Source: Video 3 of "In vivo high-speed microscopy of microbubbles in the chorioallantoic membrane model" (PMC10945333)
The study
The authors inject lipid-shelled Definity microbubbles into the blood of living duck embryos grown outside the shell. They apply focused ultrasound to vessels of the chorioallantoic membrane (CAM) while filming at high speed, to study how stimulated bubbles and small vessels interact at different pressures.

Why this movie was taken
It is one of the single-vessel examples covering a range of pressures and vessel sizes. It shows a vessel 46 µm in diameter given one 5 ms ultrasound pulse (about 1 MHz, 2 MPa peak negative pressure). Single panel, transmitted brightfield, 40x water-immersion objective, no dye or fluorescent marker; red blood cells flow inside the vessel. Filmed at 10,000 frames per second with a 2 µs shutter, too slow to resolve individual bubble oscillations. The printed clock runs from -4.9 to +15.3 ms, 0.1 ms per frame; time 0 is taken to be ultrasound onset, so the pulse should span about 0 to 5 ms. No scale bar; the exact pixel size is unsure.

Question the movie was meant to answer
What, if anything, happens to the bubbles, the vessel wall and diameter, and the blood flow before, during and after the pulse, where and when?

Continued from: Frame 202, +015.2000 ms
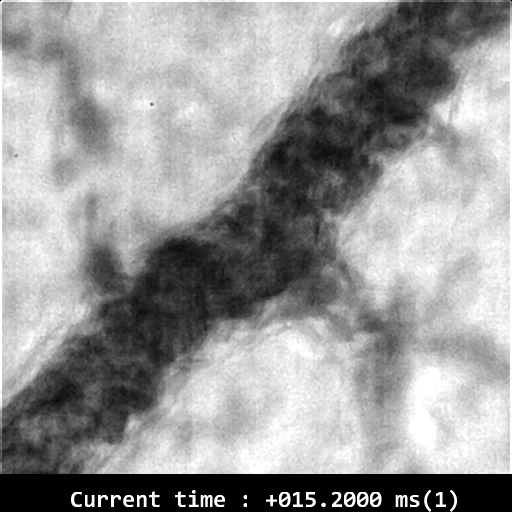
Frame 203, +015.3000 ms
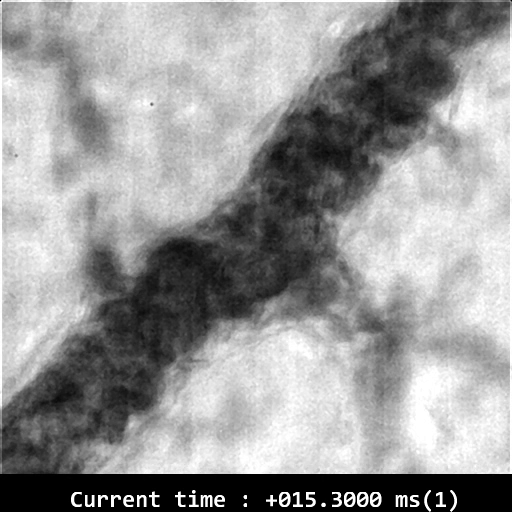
The vessel shows no resolvable change over this final 0.1 ms, so the recording ends without a delayed bubble collapse, wall jerk or renewed surge of blood. Beyond the side-branch mouth, the dark knot of converging small vessels and the blurred blood streaks leaving it keep their places and widths. The red-cell masses in the recovering limb shift by only 0.1-0.2 µm, in line with the slow forward flow just before. Cell edges and surrounding tissue soften slightly together, which points to image variation rather than cell damage.

The vessel therefore ends perfused but altered. The abrupt constriction at onset gave way to a backward surge that refilled it, and then to slow forward flow; the red cells remain rearranged and the blood column scalloped and mostly wider than at rest. Bubble activity is the probable cause: the dark bodies seen for one frame at onset were very probably bubbles, although no bubble outline was resolved. No gross leak is visible, but small endothelial injury or later bleeding cannot be judged here.

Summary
This duck-embryo CAM vessel carries densely packed red cells, whose haemoglobin outlines the lumen; ultrasound should make circulating bubbles push or pull its thin wall. From -4.9 to -0.1 ms blood flowed slowly and steadily (0.4-0.5 mm/s) through the junction, with constant calibre. At 0.0 ms, within one frame, the upstream limb's blood column shrank to about a third to a half of its width over most of its length, and two very dark bodies, very probably activated bubbles, swelled the downstream limb. They vanished within 0.1 ms, as tissue lurched several micrometres along the vessel toward them and then recoiled. Blood then ran backwards into the constricted limb, at about 25 mm/s at 0.4 ms and 12 mm/s at 1.2 ms, fading by about 3.5 ms; the neighbouring vessel and side branch also drained toward the parent. Wall outlines sharpened between 4.8 and 5.1 ms, probably as radiation force ended. Afterwards the resting flow direction returned, from the far end of the upstream limb (about 2 mm/s) past the junction from about 7 ms, and it was only reaching the downstream limb by the end. At 15.3 ms the blood column was scalloped and mostly wider than at rest.

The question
Largely answered for the vessel and flow. Before the pulse: steady slow flow. At onset (0.0 ms): brief, very probable bubble activation in one limb and abrupt constriction of the other. During the pulse: reversed flow (from about 0.2 ms) and re-expansion to about nine tenths of resting width (3.5 ms), with no second contraction. After it: the backward flow died out, the resting direction returned, and the blood column came to exceed its resting width, by about 5% in the far and middle parts of the upstream limb and 10-20% in the downstream limb, though not beside the junction. The bubbles are only partly answered: no bubble outline or oscillation is resolved, so their role is probable, not proven. Wall outlines persist and no gross leak appears, but small breaches or later bleeding remain possible.

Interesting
1. The upstream limb filled from both ends, and its far end was already moving forward within about half a millisecond of onset while the junction still ran backwards. A re-expanding vessel that draws in blood would do this. The movement is fairly certain, its cause is not. Particle tracking with bubble-free controls and a wall label would test it.

2. Blood in the small neighbouring vessel reversed: away from the parent at about 0.3 mm/s before the pulse, toward it at about 6 mm/s just afterwards and still slowly at the end. The side branch also ran toward the parent. I am confident of the movement, less so of the connections, since depth is unclear. Fluorescent plasma and volumetric imaging could map them.

3. The blood column ends scalloped and mostly wider than at rest. Within 15 ms, passive yielding of a stretched wall, or loss of tone, seems likelier than a signalled dilation, and injury is possible. Confidence is low, because blood rather than wall was measured. Endothelial labelling, a plasma tracer and later electron microscopy would distinguish these.

